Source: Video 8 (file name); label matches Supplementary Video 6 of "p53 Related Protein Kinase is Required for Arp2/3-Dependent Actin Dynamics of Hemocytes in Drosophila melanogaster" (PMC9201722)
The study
The authors ask whether the kinase Prpk has a role in actin dynamics, shape and migration of hemocytes (motile immune cells), and how it relates to the Arp2/3 complex and small GTPases such as Rab35.

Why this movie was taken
It belongs to a set of living pupae, 15-20 h after puparium formation, used to compare random hemocyte migration between genotypes. Hemocytes express EGFP under Hml-Gal4 and overexpress wild-type Rab35 tagged with YFP. One greyscale panel shows the fluorescence; the two tags are not shown separately. Frames are described as confocal projections of 15 slices 1 µm apart, every 2 min for 30 min, 40x objective. The printed clock runs from 0.00 to 30.72 min; with 25 frames, that is about 1.3 min per frame if evenly spaced. Scale bar 50 µm.

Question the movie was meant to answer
How do hemocytes of this genotype move, and what shapes and protrusions do they have over about 30 min?

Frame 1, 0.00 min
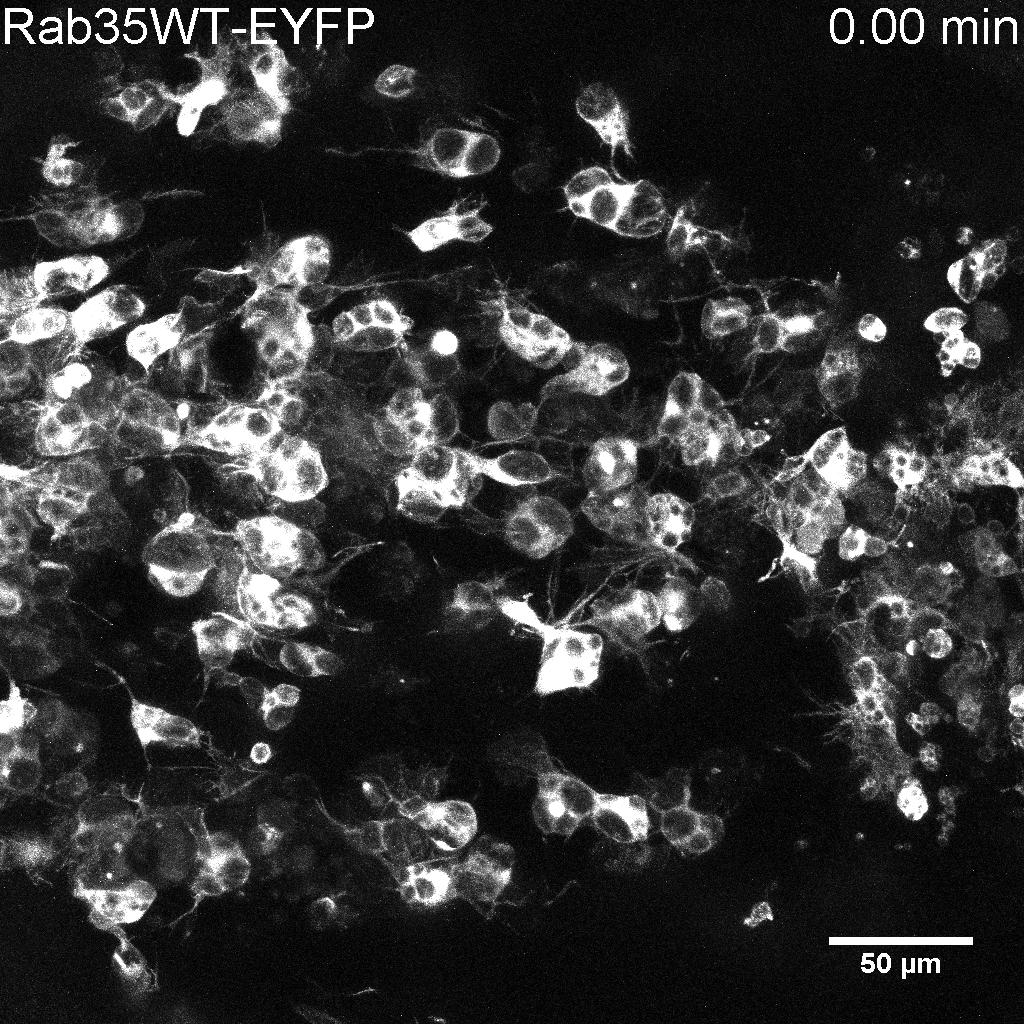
These hemocytes, the pupa's macrophages, live among tissues being dismantled and rebuilt at metamorphosis, where they crawl, engulf dying cells and digest them. In fly macrophages, Arp2/3-branched actin builds the lamellipodia used to migrate and envelop corpses, while Dia and Ena extend finger-like filopods (PMC7262594); adhesion and contraction bring the body forward. Rab35 recycles endocytic membrane; in mouse macrophages it gathers at phagocytic cups and leaves new phagosomes, and its active form recruits the actin bundler fascin (PMC4502309). Raising wild-type Rab35 promotes long intercellular protrusions in neuronal cells (PMC7544914). The experiment asks how excess wild-type Rab35 alters shape and random migration. The printed label names Rab35 alone, and another movie of the set is printed as Rab35 plus Prpk RNAi, so Prpk knockdown is probably absent here. Because EGFP and Rab35-YFP share one signal, brightness cannot be read as Rab35 location.

The population is already heavily loaded. Many cells, roughly 20-30 µm long, hold one to several round, signal-poor compartments that squeeze the cytoplasm into bright rims and bridges. Most are probably phagosomes filled with unlabelled debris, since pupal hemocytes become vacuolated while clearing larval tissue (PMC3863427) and the study's control pupa shows such compartments too; one per cell might be the nucleus, and Rab35 excess could still enlarge endosomes. Cell shapes are mixed: rounded or elongated bodies, some with fine tapering processes tens of micrometres long, others with faint, fringed skirts that suggest spread lamellae. Small, bright, round bodies may be detached or dying hemocytes. One frame cannot show whether the long processes are advancing or trailing.

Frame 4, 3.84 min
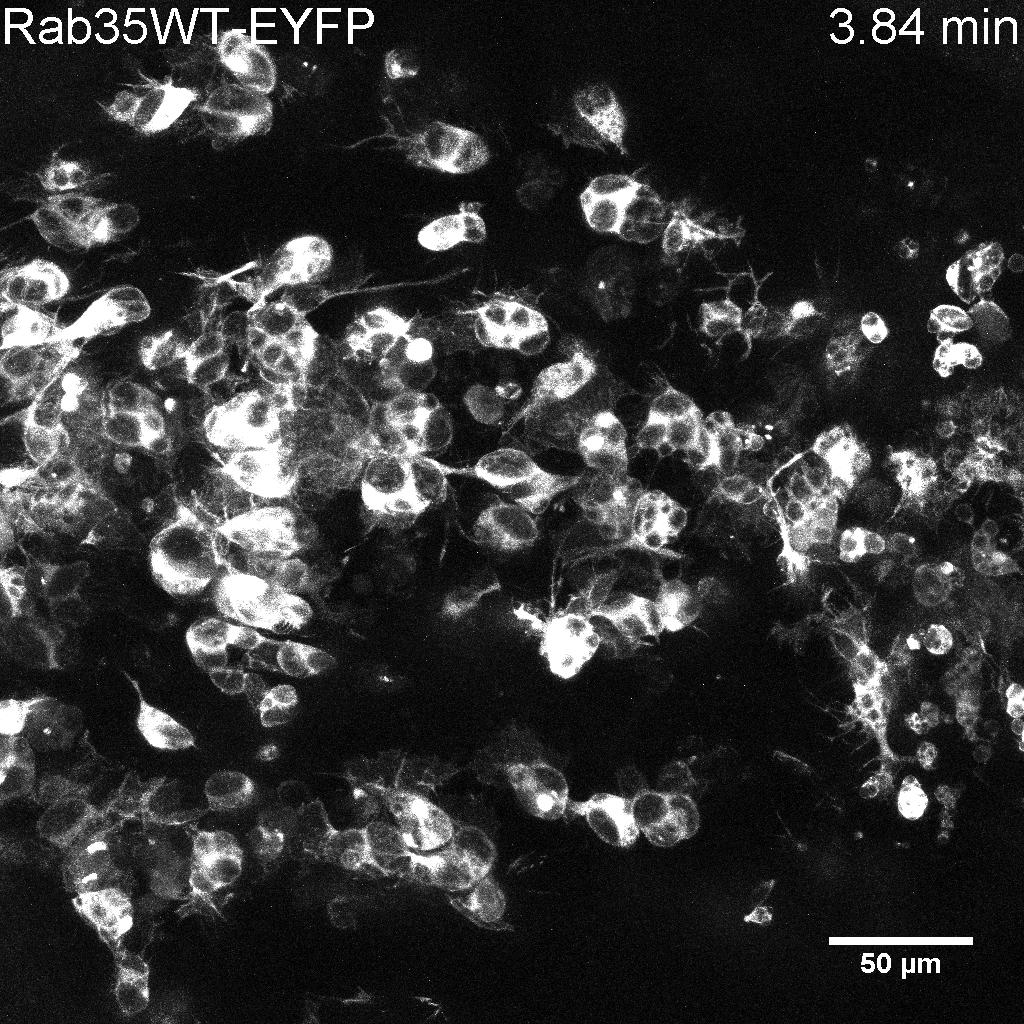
The hemocytes are crawling individually and reshaping within minutes. Some bodies advance roughly 10 µm (about 2-3 µm/min), while the group at the opposite side of the field hardly moves, which argues against simple tissue drift.

One thin process now looks like a trailing one. A vacuolated cell on the lower side of the cluster draws in a process whose bright tip approaches the body by about 20 µm, thickening and beading as it shortens, while the bright mass the cell belongs to spreads about 8 µm the other way. This fits adhesion release followed by contraction, with excess membrane crumpling up. Other processes differ. The brightest angular cell shrinks its broad arm to a ragged stub and rounds up, but its body shifts about 5 µm toward the side bearing its arms, mostly in the first 1.3 min, so these arms probably pull rather than trail. Another cell moves toward its tapered arm, and a long straight process near the cluster persists.

Large compartments remain inside moving, deforming cells, so the cargo does not prevent migration, though it may slow it. A bright round body now touches a vacuolated hemocyte, but uptake is not shown.

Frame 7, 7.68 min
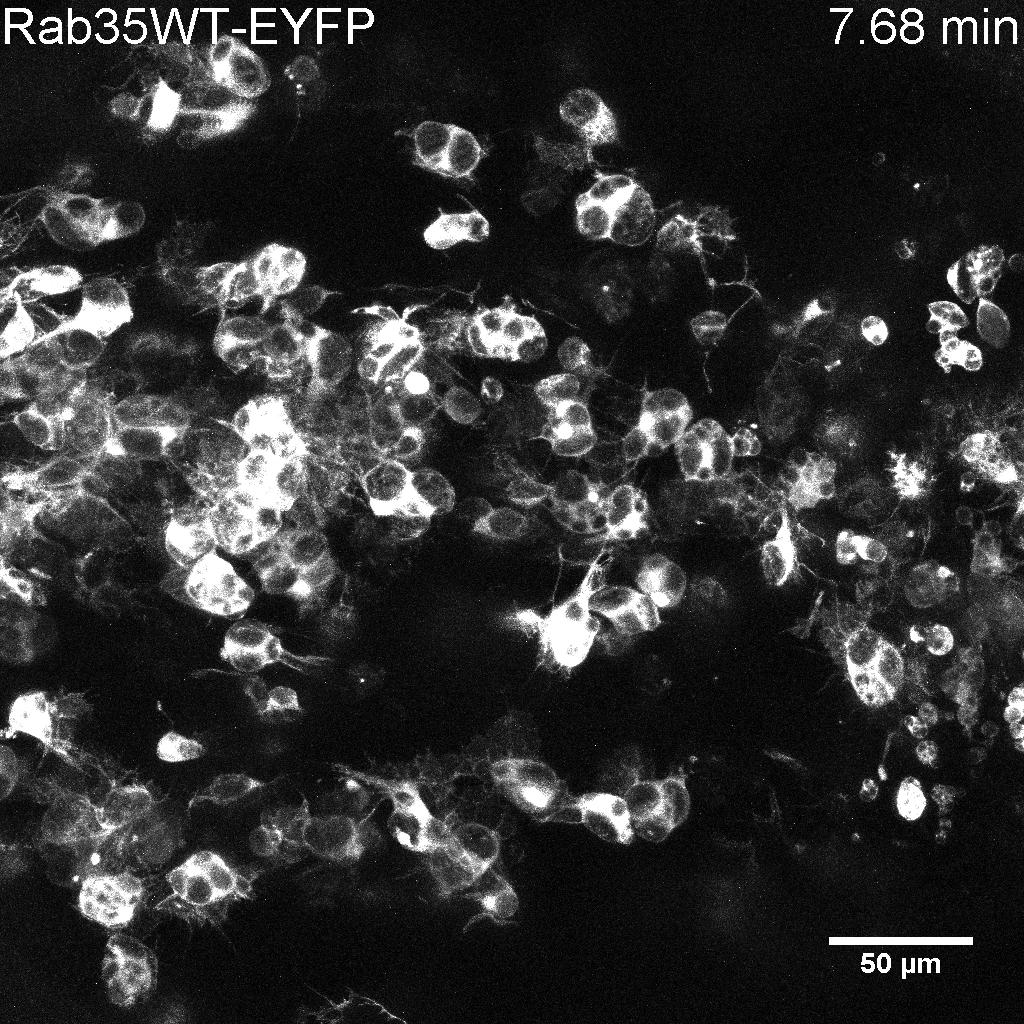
The dominant change is collapse of processes into compact, phagosome-rich bodies, probably contraction following adhesion release. The spiky, branched hemocyte at the far side of the population gathers into a smooth oval whose compartments are now clearly outlined. An upper two-compartment cell draws in its long, fine fibres while its body shifts a few micrometres toward them rather than away, so these fibres do not trail. A tapered central cell loses its tail within about 1.3 min, and a neighbour then comes to lie against it, though a projection cannot separate contact from overlap. The long process near the cluster now thins to a faint, beaded strand, perhaps a retraction fibre.

Protrusion continues elsewhere. One loaded cell forms forked, hand-like projections, and fine branched processes remain stretched near another. A central vacuolated cell with two large compartments barely moves and keeps both, but loses its thin link to a spindle-shaped neighbour, which fades, possibly leaving the imaged depth. The bright round body remains outside its neighbour, so uptake is still unseen.

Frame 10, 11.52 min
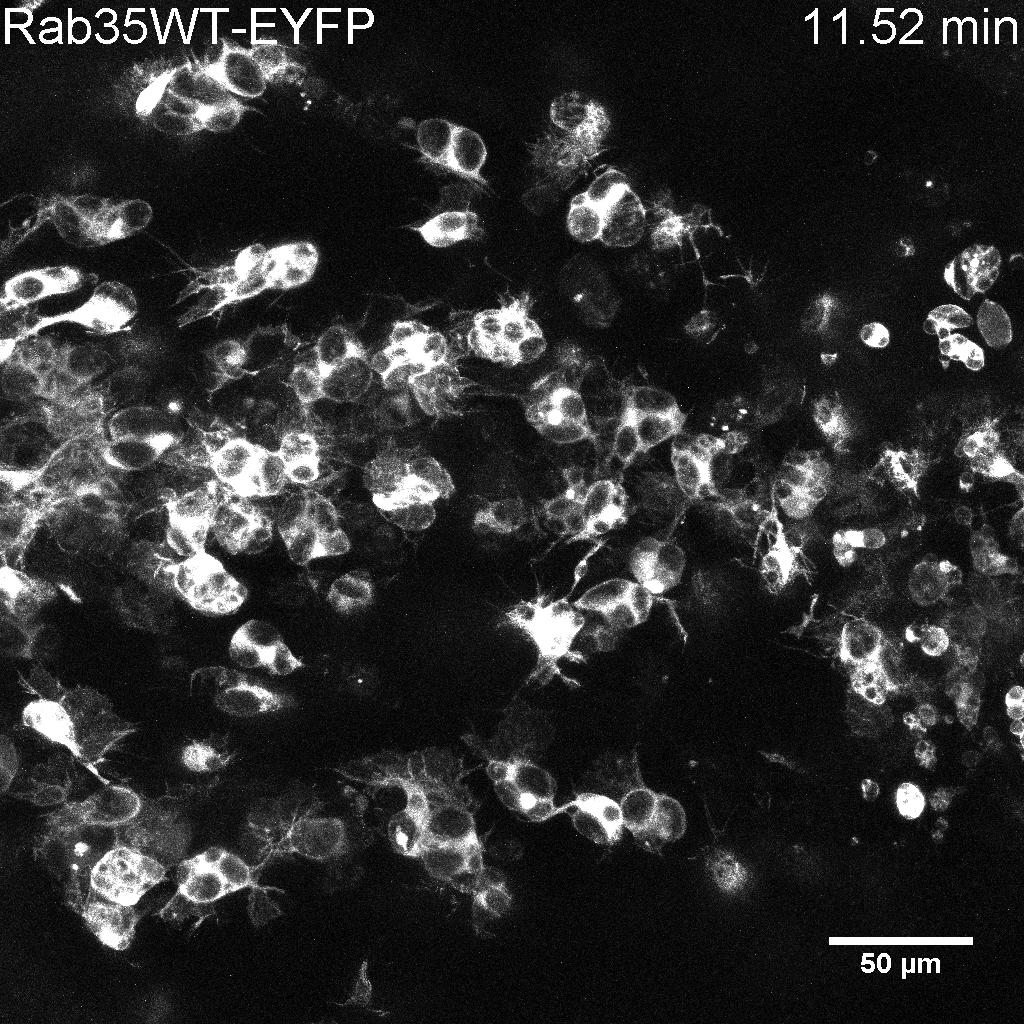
The crowded hemocyte cluster is loosening: bright cells that looked fused at 7.68 min separate into individual bodies packed with compartments, each probably contracting and pulling back from its neighbours. Changes in depth may add to the effect.

The clearest protrusion so far comes from a bright cell at the cluster's lower flank. Its small skirt grows into a broad, ribbed, spiky-edged fan whose margin advances roughly 15 µm (about 4 µm/min), and the body shifts the same way. This suits a lamellipodium, probably Arp2/3-driven with bundles inside, so loaded cells can still build broad fronts. Retraction continues too: the tailed, vacuolated cell below the cluster shortens its process to a nub, mostly in the last 1.3 min, and its body edges toward that side, so not every lost process is a trailing tail.

The brightest central cell sends out stubby processes again, so its earlier rounding was reversible. The bright body beside the upper vacuolated cell dims and disappears; uptake and loss of focus look alike here.

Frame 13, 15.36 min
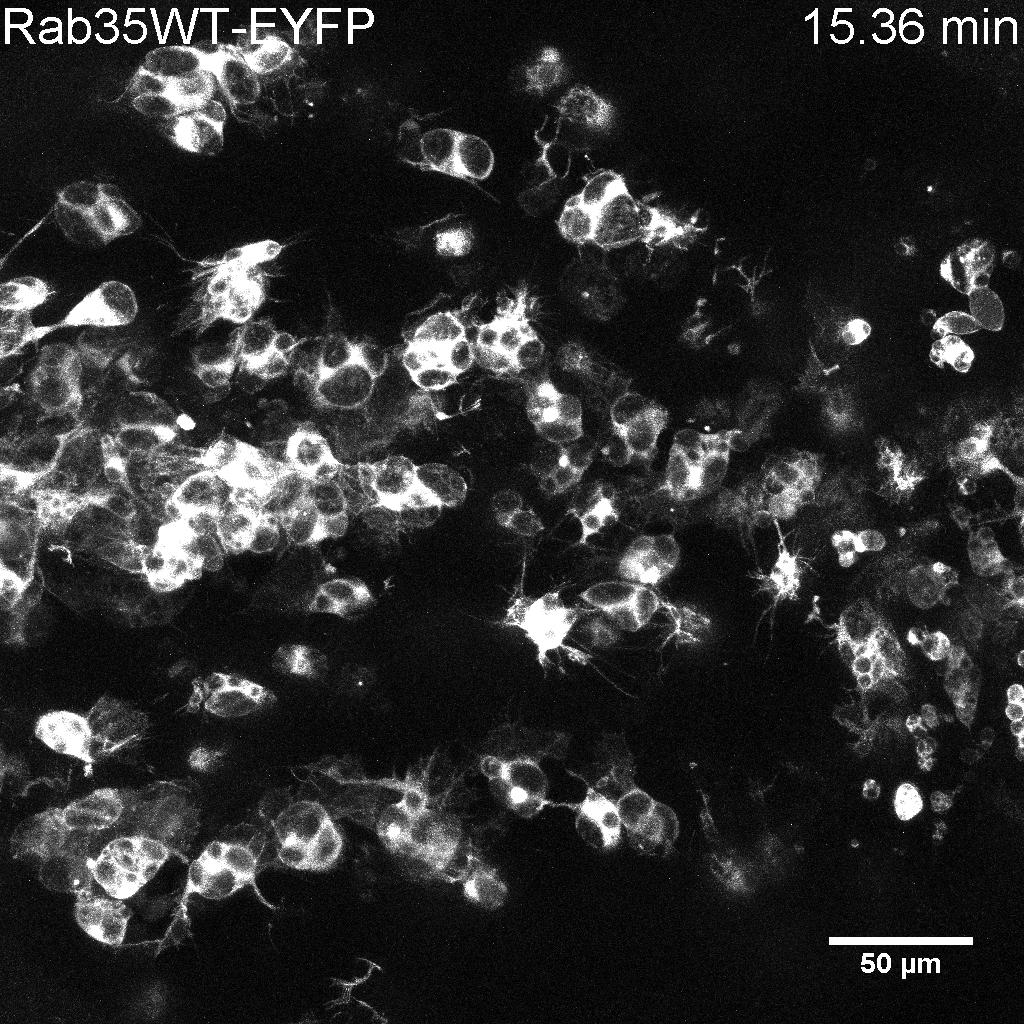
The cluster re-packs: the gaps reported at 11.52 min were transient, as phagosome-loaded cells crowd together again, though a projection cannot distinguish contact from overlap. A bright cell on the cluster's lower side extends spikes, then a thin sheet away from the cluster. Its body moves about 12 µm toward that side (3 µm/min), as expected if lamellipodial protrusion and adhesion pull a loaded body forward.

The hemocyte above the cluster with a brush of processes, perhaps two overlapping cells, shortens toward the brush, mostly between 12.80 and 14.08 min, so these processes probably anchor the advance rather than trail.

Elsewhere, one upper hemocyte's spread skirt is replaced by branched strands, probably because membrane between adhesions withdraws. Near the upper three-lobed cell, a spiky neighbour's branched process loses its visible link, leaving an isolated, slender arbor; it may have broken or only thinned or left focus. Meanwhile, the cell beside the brightest central hemocyte branches its simple process by 12.80 min, so outgrowth accompanies retraction. A faint, round hemocyte then appears under these branches, so part of the tuft seen now may belong to that second cell.

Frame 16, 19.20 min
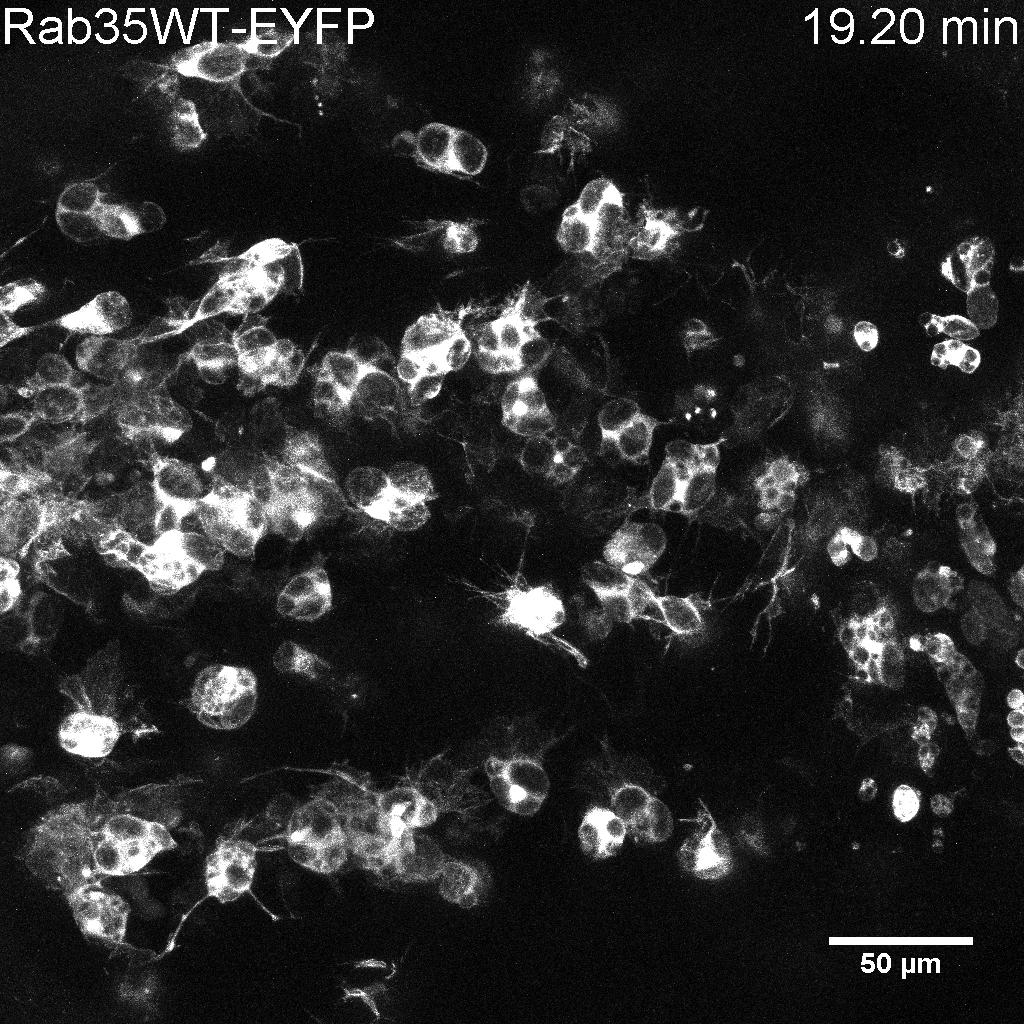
Individual hemocytes are now turning and switching between spread and rounded states. The loaded cell below the cluster keeps a fringed fan, but over about 4 min swings it roughly a quarter turn toward the cluster, leaving a ragged remnant on its former side. This suggests that protrusion, probably Arp2/3-driven, starts on a new flank while the old one retracts. Its body shifts about 9 µm (2-3 µm/min) toward that former front, so body movement may lag the new polarity.

Two compartment-filled hemocytes nearby round up, one by 16.64 min and the other mostly after 17.92 min, probably by contraction after losing adhesion.

Beside the brightest cell, a smooth lobe holding a compartment replaces the branched tuft. It lies where the faint, round hemocyte appeared earlier, so it is probably that second cell coming into the imaged depth beneath the branches, rather than cargo flowing into an outgrowth. The star-shaped cell on the other side of that tuft thins into long branched strands without an obvious body, which may have stretched or left the imaged depth.

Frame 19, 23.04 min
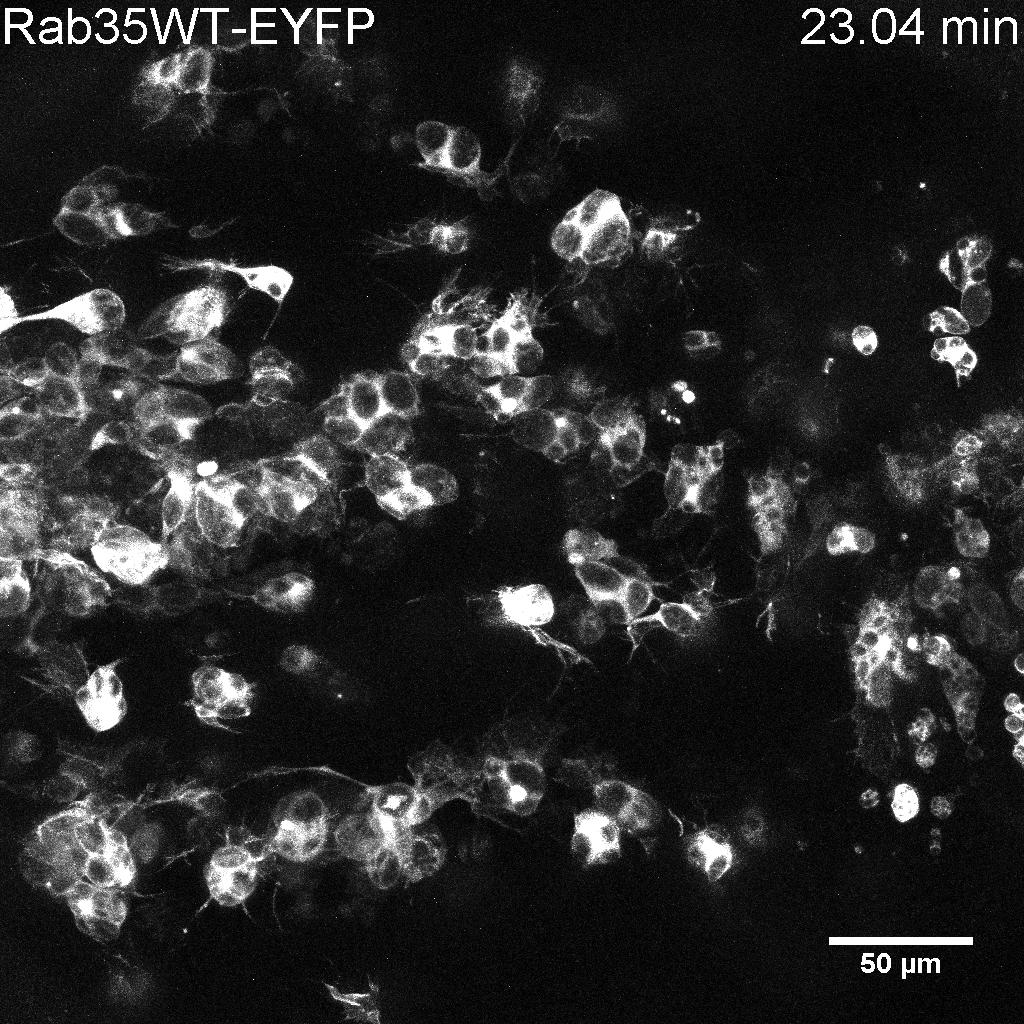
Anchored outgrowths now lead body movement in several hemocytes. The bright cell on the cluster's lower side draws its body about 15 µm into its branched arm, almost all after 20.48 min (near 6 µm/min), and ends as a smooth oval. Contraction against adhesions in the arm could do this. The cell that had swung its fan follows: its old-side remnant goes first, then its body moves about 11 µm toward the cluster, supporting the idea that movement lags new polarity.

One recently rounded neighbour regrows short spikes, and the other tapers toward the cluster, so their rounding was reversible. Elsewhere, a two-tailed cell loses its long process, and the brightest central cell drops most spikes but keeps a frayed pair.

The body-less strands reported at 19.20 min break up: the long strand thins away after 21.76 min and leaves a short branched tuft without a visible link. A compartment-filled hemocyte stretches a few micrometres toward the strands meanwhile, so they may have been its processes, although overlap is possible. The elongated upper cell proves to be two overlapping hemocytes, now separating.

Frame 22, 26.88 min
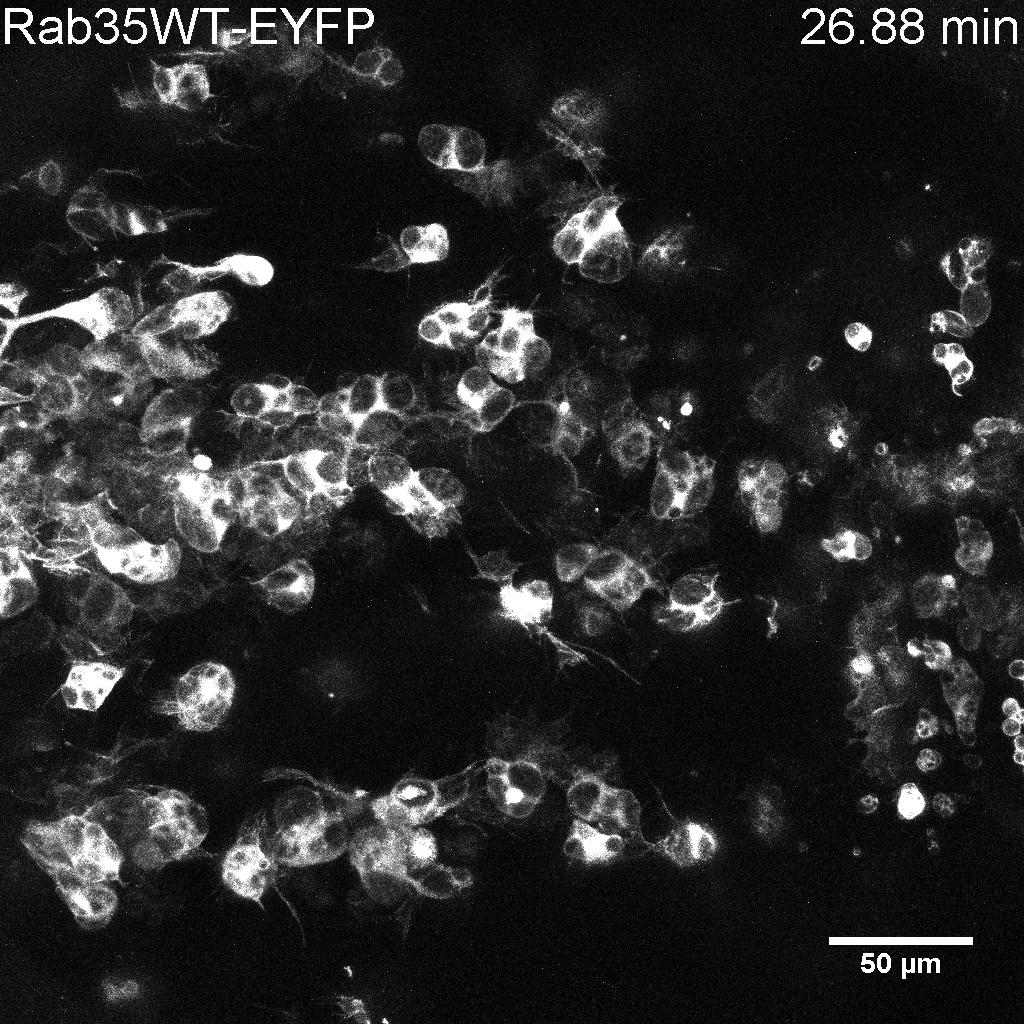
Several hemocytes finish pulling themselves into anchored processes. The bright, two-tailed upper cell loses its thin side process, then rounds into a smooth drop about 7 µm nearer its remaining bundle. A fainter cell above the cluster similarly compacts about 8 µm toward its brush, and the fan-bearing cell below the cluster steps about 9 µm toward its fan after 24.32 min. Adhesion followed by contraction would explain these. Of the two brush-bearing neighbours, the left one shifts about 6 µm toward its brush while the other hardly moves. Both lose most spikes after 25.60 min, so such processes do not always produce a step.

The brightest central cell stays put while the tip of its long process advances from roughly 30 to nearly 50 µm from the body's centre and a spread arm appears on the opposite side; competing anchors may cancel each other, although overlap is possible. Nearby, another compartment-filled hemocyte gathers its branched processes around its body. The short tuft beyond it, about 15 µm long, stays without a visible link, while the cell that had stretched toward it draws back, so the tuft may be a shed fragment.

Beside the cluster, a compact hemocyte becomes a 30 µm row of compartments abutting its neighbour, perhaps by stretching or by entering the imaged depth.

